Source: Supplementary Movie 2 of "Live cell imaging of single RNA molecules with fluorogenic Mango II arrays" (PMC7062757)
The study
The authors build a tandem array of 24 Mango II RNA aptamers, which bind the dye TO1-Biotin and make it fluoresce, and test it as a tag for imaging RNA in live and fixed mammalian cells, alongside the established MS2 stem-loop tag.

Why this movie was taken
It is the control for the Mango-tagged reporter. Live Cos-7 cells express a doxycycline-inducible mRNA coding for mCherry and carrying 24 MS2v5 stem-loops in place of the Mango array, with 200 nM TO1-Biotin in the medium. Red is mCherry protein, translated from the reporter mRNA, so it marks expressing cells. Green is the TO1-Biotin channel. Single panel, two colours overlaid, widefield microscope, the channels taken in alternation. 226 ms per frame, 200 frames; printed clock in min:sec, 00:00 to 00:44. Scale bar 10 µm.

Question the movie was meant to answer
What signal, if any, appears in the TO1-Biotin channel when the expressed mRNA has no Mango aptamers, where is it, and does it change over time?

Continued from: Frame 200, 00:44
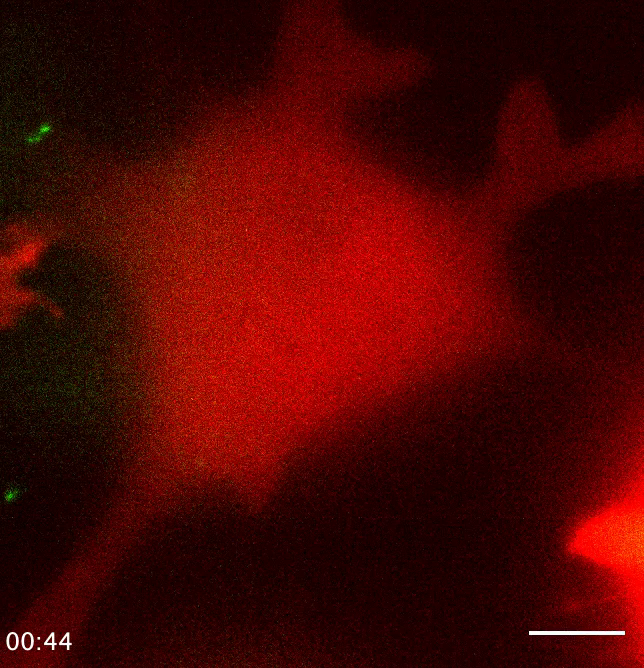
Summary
These Cos-7 cells transcribe a doxycycline-induced message carrying MS2v5 hairpins and translate it into mCherry, which marks expressing cells but not individual RNAs. TO1-Biotin, known to brighten when Mango holds it rigid, has no Mango to bind here.

At 00:00 the central cell is already full of mCherry, yet it has no population of TO1-Biotin foci, and none appears by 00:44. Its mCherry dims by about a tenth with an unchanged outline, probably by bleaching. Abrupt losses that hit every cell are missing channels, not biology: mCherry is absent at 00:16 and once at 00:18, and TO1-Biotin is absent for one frame each at 00:15 and 00:19.

The mCherry-free frames expose a weak TO1-Biotin haze, partly associated with the cell, and a speck about 1 µm wide near its lower margin that is present and in place throughout. The haze drops by about a fifth between the first two frames, then stays level, and its grain reshuffles like noise. Two clusters outside the mCherry-filled body remain fixed and do not bleach; the lower one brightens slightly. The brightest neighbour also glows in this channel and slowly fades.

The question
Without Mango, the central cell gives only a weak, diffuse TO1-Biotin haze, strongest on one flank and extending past its border, plus a faint patch and speck that hardly move. No mobile mRNA-like foci or bright transcription site can be detected. Brighter signal lies in two fixed clusters outside this cell and in the most strongly expressing neighbour. After the second frame the haze stays level to 00:44 and nothing accumulates in the cell, while the neighbour's signal falls by about a fifth over the movie.

The matching Mango movie of the same study shows what was missing: there several bright foci are visible at most moments, some moving between frames, and a diffuse TO1-Biotin glow fills the expressing cell as mCherry does. The control answers clearly for bright, mobile foci in this cell; spots about twice as bright as the speck would have been found even on the hazy flank. It answers only partly for dimmer RNAs, the sources of the background and other cells. The two movies may not share display settings, so their brightness cannot be compared directly.

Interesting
The brightest neighbour glows in the TO1-Biotin channel even when mCherry is missing (00:16), while the moderately expressing central cell shows haze that does not follow mCherry. The neighbour's glow fades and the haze does not, so they probably differ in source. The glow could be leakage from very abundant mCherry, autofluorescence or dye held by a thick or stressed cell. Its presence is certain, its cause is not. Imaging without dye, across a range of expression, with a viability marker would separate these.

The two outside clusters and the lower-margin speck persist in place. The clusters may be dye aggregates or debris, and the speck a dye-holding vesicle or lysosome. I am confident that the clusters are immobile and that the speck is real and nearly so, but identity is a guess. Compare dye-free and cell-free dishes, and add lysosomal and membrane markers.

mCherry differs greatly between cells, perhaps through unequal reporter copy number or induction, although thickness contributes. The difference is clear but cannot be measured where the signal saturates. Counting reporter mRNAs by single-molecule FISH alongside unsaturated, volume-corrected mCherry would test it.

